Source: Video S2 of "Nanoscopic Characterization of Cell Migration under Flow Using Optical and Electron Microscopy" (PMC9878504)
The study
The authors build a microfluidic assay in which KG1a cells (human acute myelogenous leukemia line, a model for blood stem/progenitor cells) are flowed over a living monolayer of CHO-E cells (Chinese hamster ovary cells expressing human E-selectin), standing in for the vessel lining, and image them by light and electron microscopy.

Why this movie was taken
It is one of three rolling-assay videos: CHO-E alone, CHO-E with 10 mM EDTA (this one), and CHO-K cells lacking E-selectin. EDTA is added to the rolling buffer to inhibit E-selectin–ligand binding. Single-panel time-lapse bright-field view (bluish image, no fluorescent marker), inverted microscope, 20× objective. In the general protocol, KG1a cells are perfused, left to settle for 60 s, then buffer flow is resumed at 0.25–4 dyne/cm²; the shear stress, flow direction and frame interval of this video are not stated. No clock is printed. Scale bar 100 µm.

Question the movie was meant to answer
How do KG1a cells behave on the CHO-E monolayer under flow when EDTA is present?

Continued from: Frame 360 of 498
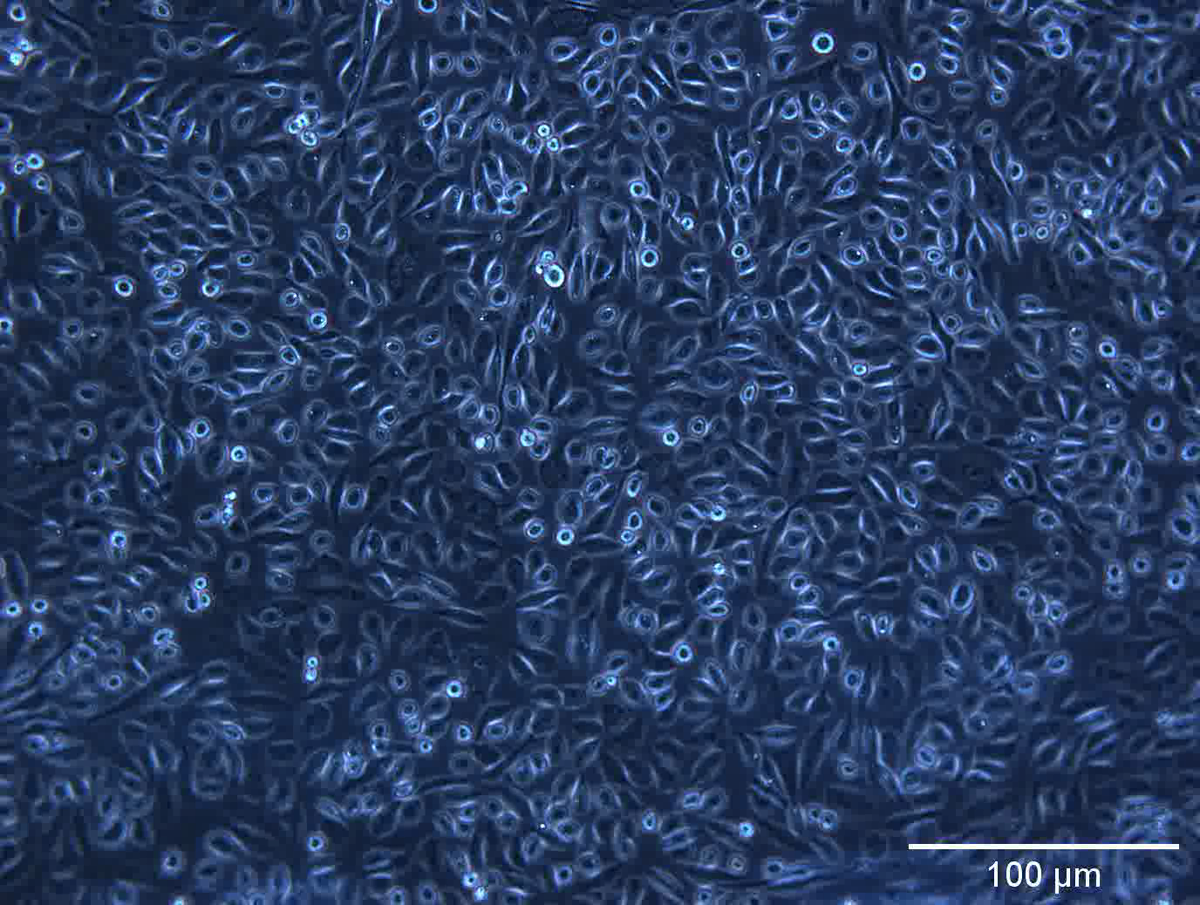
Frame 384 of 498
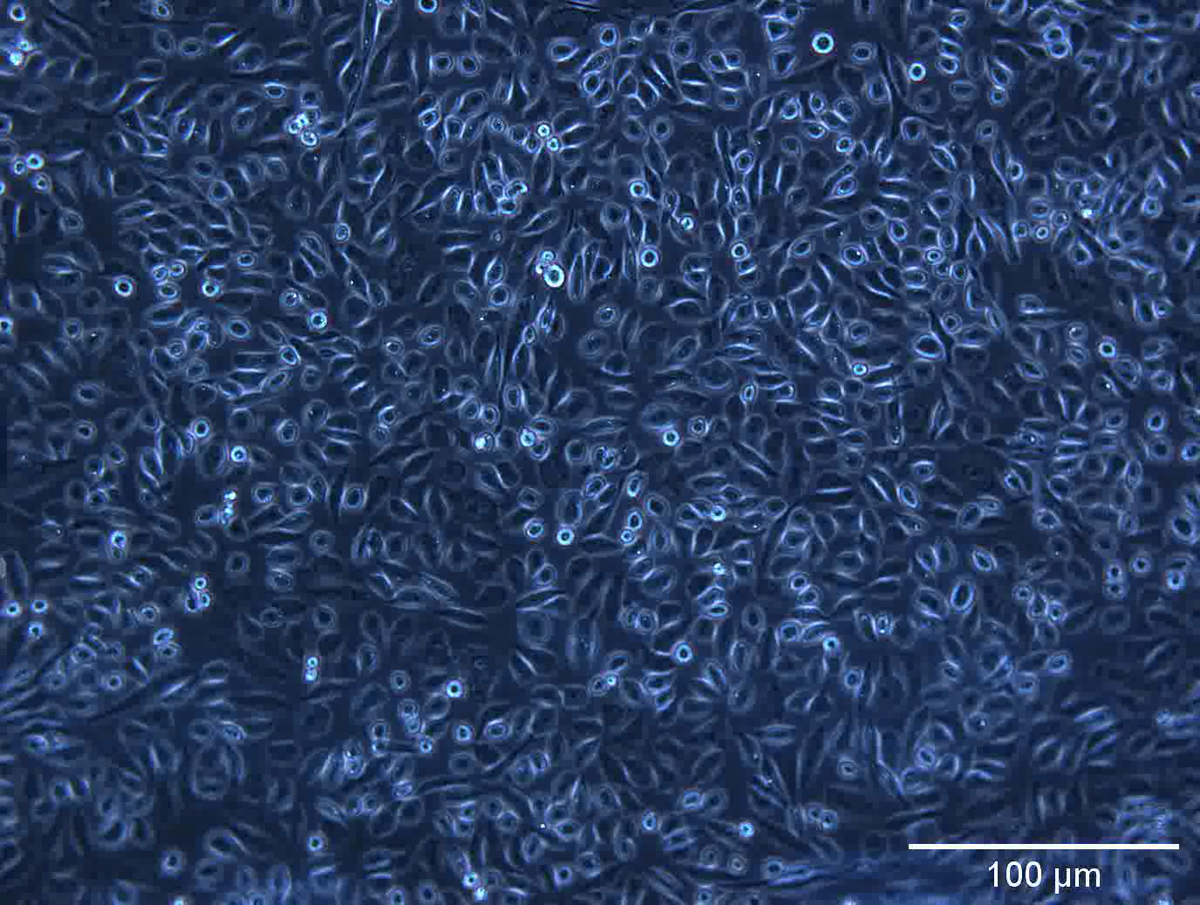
The CHO-E layer has not captured the cell left open in my last note. It reappears about 115 µm and then about 70 µm farther along its line in the next two frames and is gone. About four more suspended cells, probably KG1a, then cross right of centre and at the edges of the monolayer, in steps of roughly 75-125 µm per frame, and none slows into a round body. The last is still in view on the right. The round cells and their spread neighbours hold position, so the surface is still there to bind.

The run of misses fits EDTA keeping Ca²⁺ out of E-selectin's binding site, but this movie alone cannot separate that block from flow too fast to allow bonds. The companion run on CHO-E without EDTA helps: free cells there take similar steps, near 85 µm per frame, yet well over a hundred round cells creep along the flow axis, the clear rollers at about 0.3 µm per frame. Speed alone therefore does not seem to explain the missing rollers here.

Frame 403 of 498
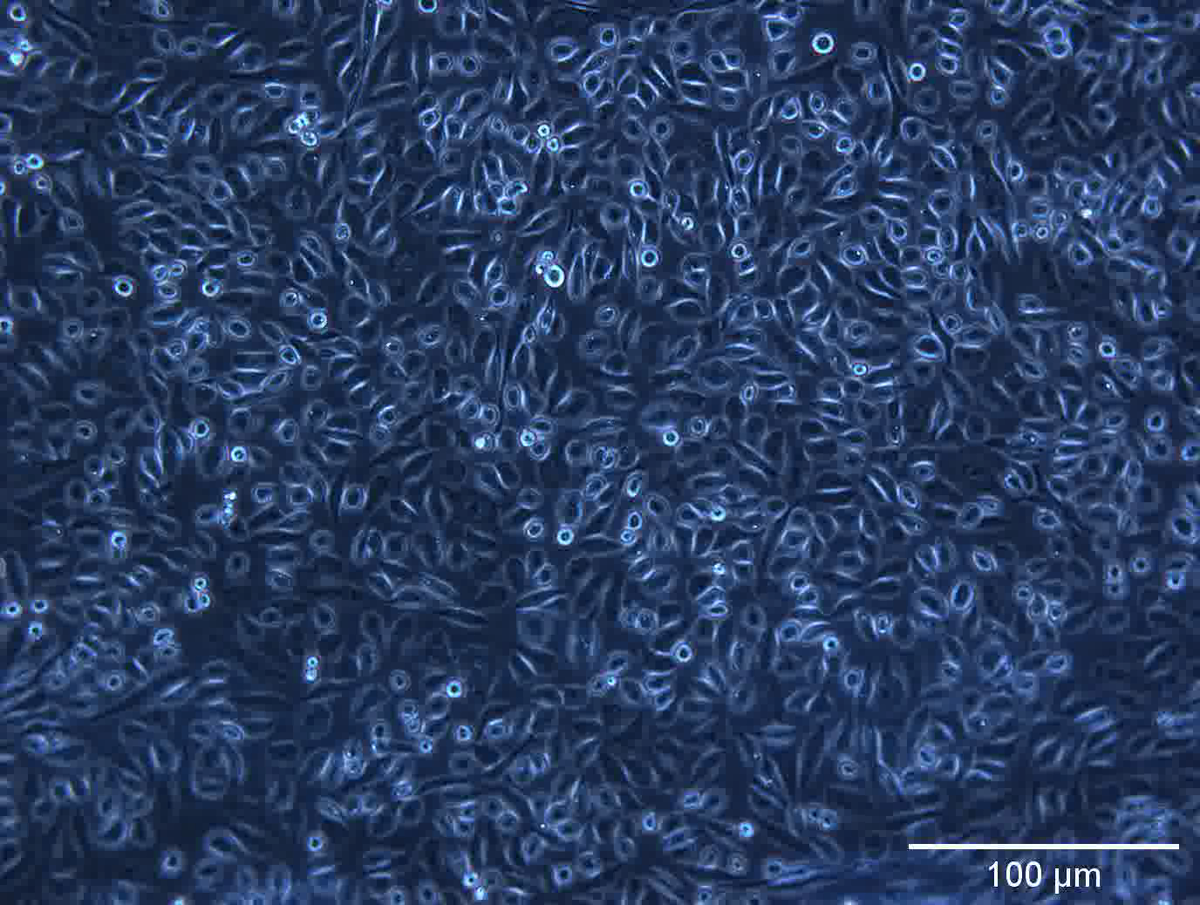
The CHO-E layer still shows no captured KG1a cell, and almost nothing new reaches it. The cell in view over the right part of the monolayer when the last interval ended, probably a KG1a, lies about 85 µm farther along the same line one frame later. The patch there then keeps its place for several frames and fades without becoming a round body, so it is compression residue left behind as the cell moved on. A roller would have crept along the flow axis while it remained visible.

No further passage is evident, so the lull gives E-selectin no fresh test. It does give time for any slow roller left from earlier deliveries to reveal itself by creeping, and none does. The anchored round cells and spread CHO-E cells keep their places and neighbours, so a surface for capture remains. The result still fits Ca²⁺-depleted E-selectin, but it scarcely strengthens the case.

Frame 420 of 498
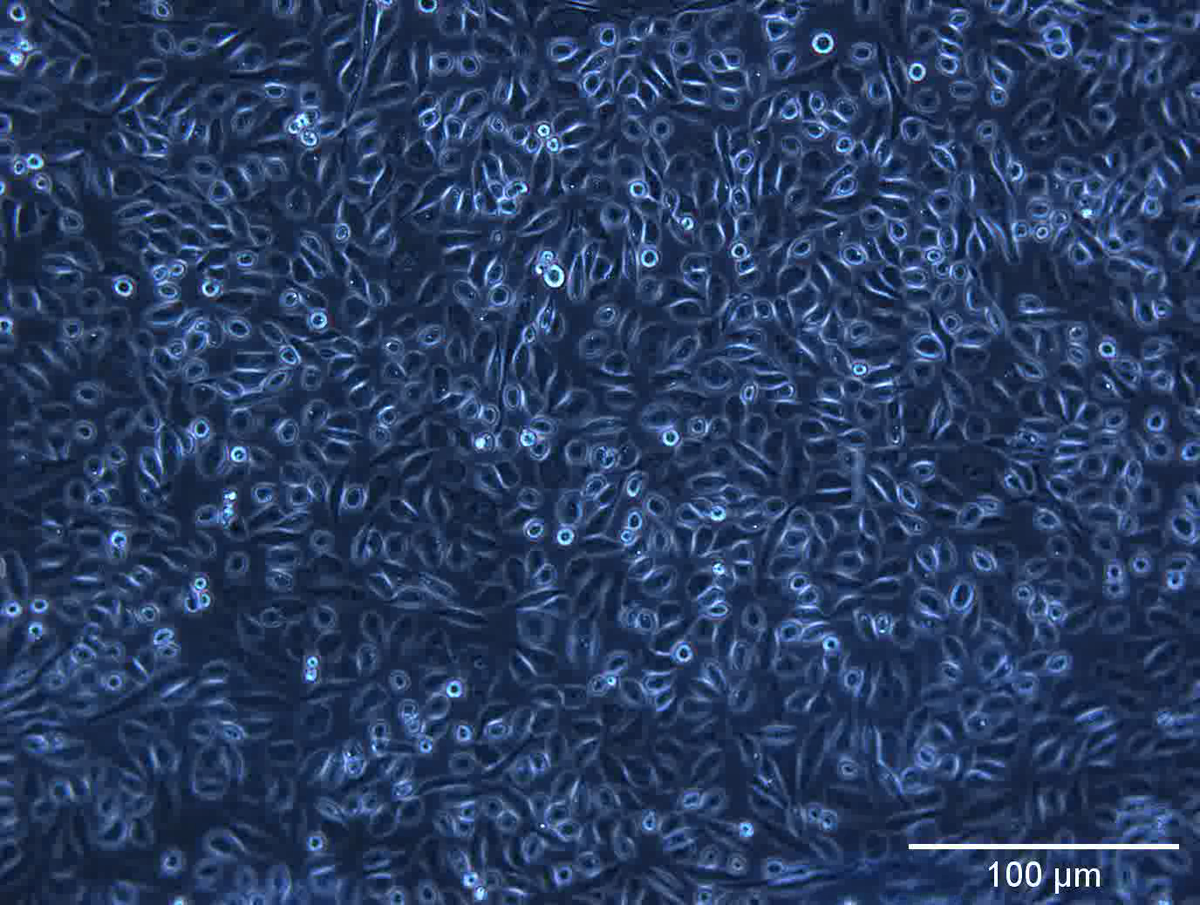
The CHO-E layer lets two more suspended cells, probably KG1a, pass without visible braking. After a stretch with no clear passage, one crosses near the centre, seen in four successive frames in steps of about 77, 80 and 120 µm. As it leaves, a second smear appears over the right half of the monolayer. One frame later that site is clear, and a similar smear about 20 µm long lies roughly 76 µm farther along the same flow line.

That cells on well separated paths keep to the same range of steps suggests that the fluid sets the pace, as expected if E-selectin without Ca²⁺ cannot tether. Flow speed rises with distance from the wall, so similar steps also mean that these cells travel at similar heights, possibly just beyond bond reach. Whether the second cell slows farther on is still open.

The round cells and their spread CHO-E neighbours stay in place, so the layer remains available for capture.

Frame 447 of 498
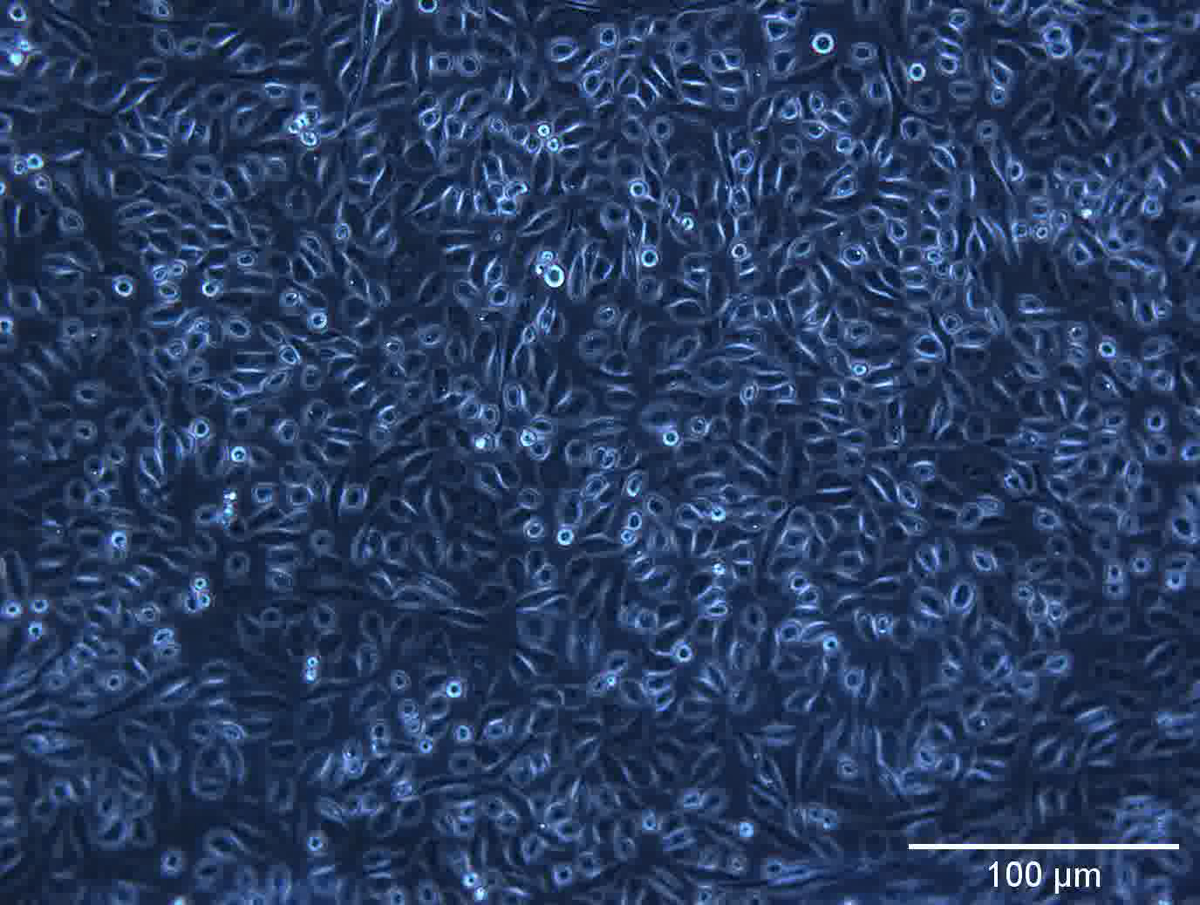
The CHO-E layer has not caught the cell left open in my last note. One frame later it lies nearly 120 µm farther along its line, and then it is gone, with no round body left behind and none creeping along the flow axis. That cell, probably a suspended KG1a, was carried on without lasting bonds. No other passage is evident until the very last frame, when a new streak appears right of centre, its fate open. The round cells and their spread CHO-E neighbours stay in place.

The continued lack of capture fits EDTA stripping Ca²⁺ from E-selectin, but EDTA is not specific to it. Integrins on KG1a cells, such as VLA-4, also need divalent cations, so EDTA would weaken any grip they offered too. This movie therefore cannot assign the missing adhesion to E-selectin alone. The CHO-K run, which lacks E-selectin but should keep its cations, addresses that: if cells also fail to roll there, E-selectin is the likely tether.

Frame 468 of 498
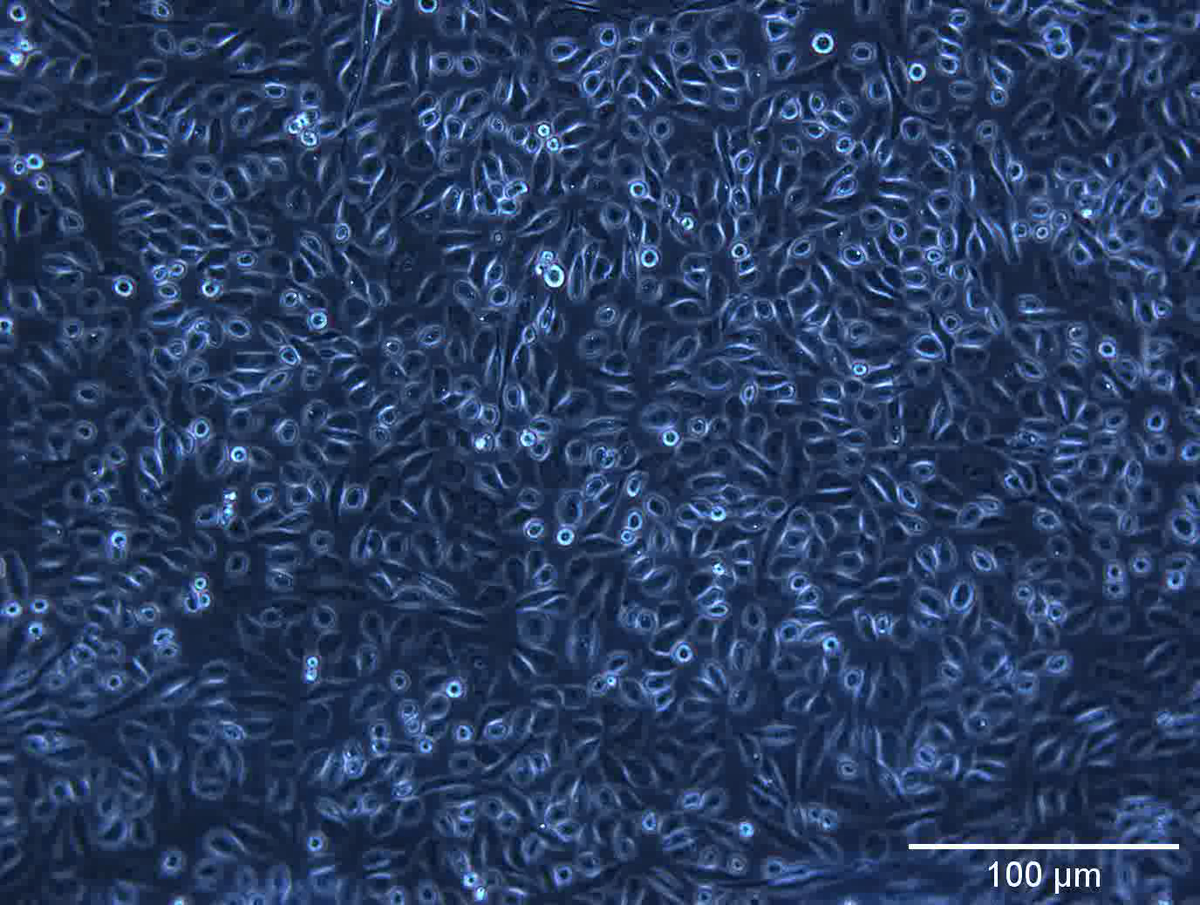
The CHO-E layer still has no visible KG1a roller, although several more cells cross it. The one left open right of centre is found about 147 µm farther along its line two frames later, and then leaves. Two more, probably also suspended KG1a cells, follow within a few frames, one near the centre and one farther right, each advancing about 90-160 µm per frame. At the end another has entered beside a bright round cell near the right edge and has already moved nearly 100 µm in one frame, its later path still open. None shortens into a round body.

The anchored round cells and their spread neighbours keep their places.

A lasting block is chemically plausible. EDTA binds Ca²⁺ far more tightly than selectins do, and 10 mM would exceed the 1-2 mM Ca²⁺ typical of such buffers, although this buffer's Ca²⁺ is not stated. In other work, 10 mM EDTA abolished rolling of E-selectin-bearing cells on leukaemic-cell ligands (PMC6770432). E-selectin would then stay inactive while the EDTA buffer flows, consistent with no late recovery of rolling.

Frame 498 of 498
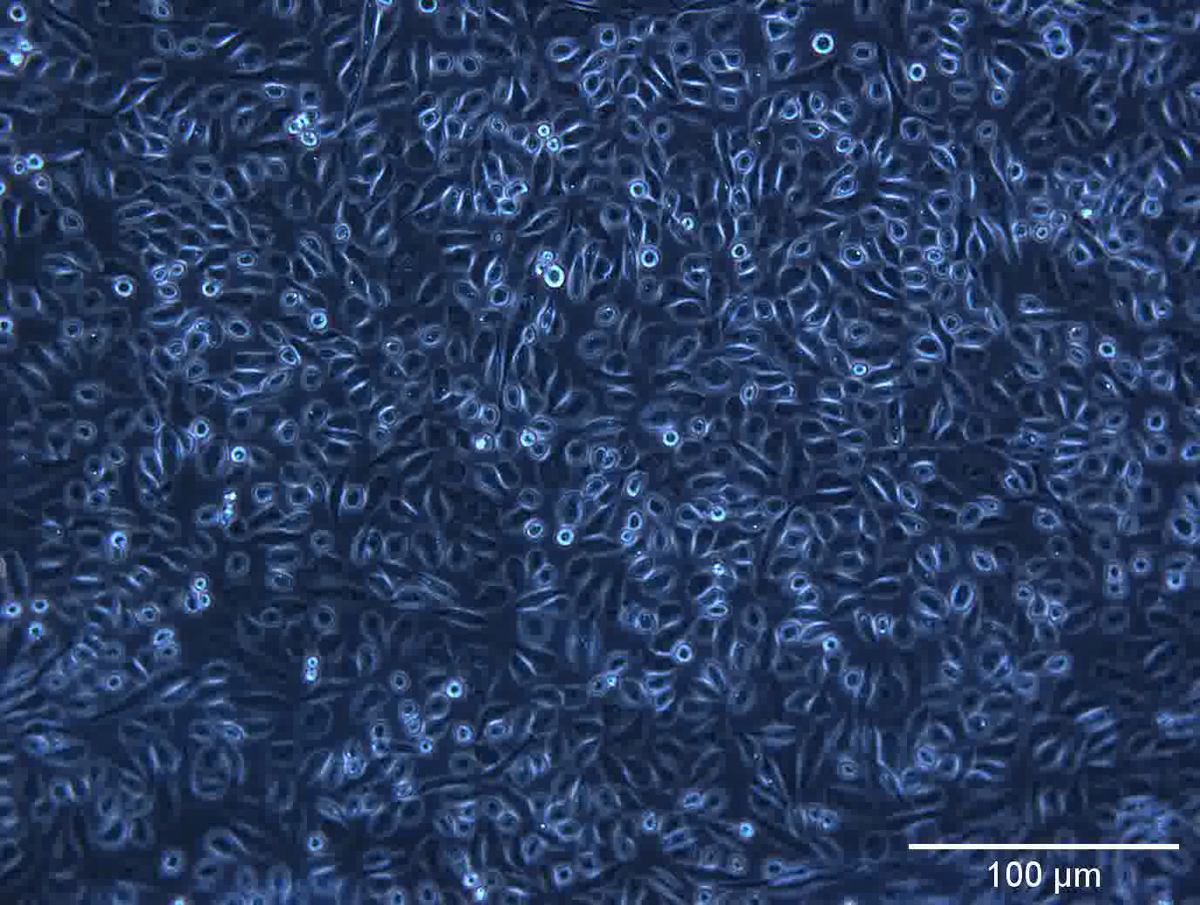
The CHO-E layer ends the movie with no KG1a cell visibly rolling on it. The cell left open in my last note, probably a suspended KG1a near the right edge, moved about 67 µm on in the next frame and then left. One more crosses right of centre soon after, in steps of roughly 85-125 µm, and then no further passage is evident.

The round cells beside the same neighbours and the still-spread CHO-E cells show that the layer's own adhesion outlasts the recording. Loosely resting bodies were swept off together early, while later cells passed without visible braking. That is how KG1a cells should behave if EDTA keeps Ca²⁺ from E-selectin: neither settled nor arriving cells gain a grip.

The movie therefore supports a lack of capture under EDTA, but does not by itself prove the cause. The cells are unlabelled, their exact distance from the surface is unknown, and EDTA also affects integrins, so the conclusion rests on comparison with the untreated CHO-E and CHO-K runs.

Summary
E-selectin on the CHO-E layer should catch passing KG1a cells only while its lectin domain holds Ca²⁺. EDTA removes that ion, so cells should follow the flow. Times are frame numbers, because the frame interval is unknown.

From frame 1 to about 24, loose bright bodies rested on the layer or drifted slightly, while two dozen or so blurred bodies, probably suspended KG1a cells, drifted above it. Between frames 24 and 28 sixteen bodies across the whole field set off together and sped up in step, from a few micrometres per frame to tens of micrometres near frame 36, as flow rose. One was a ring-like round cell near the upper left, so such cells are not all anchored.

Streaks then crossed, probably suspended KG1a cells: about three new ones per frame at frames 33-48, about two at 48-73, one at 73-144, and fewer than one in four after 190. Steps were typically 80-90 µm per frame (mostly 50-120), with no visible braking. No round cell was gained or lost after about frame 49, and the spread CHO-E cells kept their places to frame 498.

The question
Largely answered. With EDTA, resting bodies are swept off (frames 24-36), and well over 150 later passages, probably KG1a cells, cross without visible capture or rolling (frames 48-498; clearest near 225-228, 264-267, 319-323, 331-334 and 416-419). Too fast a flow is an unlikely explanation. In the companion CHO-E run without EDTA, free cells take similar steps (about 85 µm per frame, with similar smears), yet well over a hundred round cells creep downstream, the clear rollers at about 0.3 µm per frame, a few hundred times slower. The same search finds no roller here. The CHO-K run also shows hardly any creeping cells, but it has few cells and its flow could not be matched. In other work KG1a cells bind E-selectin only with Ca²⁺ present (PMC8280113, PMC7076219). Still open are the identity of the unlabelled cells, their exact distance from the surface and EDTA's effect on integrins. A blocking antibody against E-selectin, with Ca²⁺ left in the buffer, would separate these.

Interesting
The resting bodies accelerate in unison. A shared rise in flow explains this better than residual contacts, which should break at scattered times. I am fairly confident of the synchrony; recording the pump's flow alongside would confirm the cause. Later, two cells crossing at frames 264-267 lengthen and shorten their steps together, which points to uneven frame timing rather than bonds.

Several bodies swept off early have bright cores of about 3 µm, less than half the width of the ring-like cell that left with them (about 7 µm), and rollers in the run without EDTA are mostly about 5-6 µm. The passing streaks have similarly narrow cores. Some may be fragments or dead cells, or whole cells slightly out of focus. I am moderately sure of the size difference and unsure of identity. A KG1a dye plus a viability stain would settle it.

Most round cells resist both flow and EDTA throughout. They are probably rounded CHO-E cells, with matrix contacts that outlast cation loss, but KG1a cells stuck without Ca²⁺ are possible. Imaging the layer before adding labelled KG1a cells, and lengthening EDTA exposure, would test this.

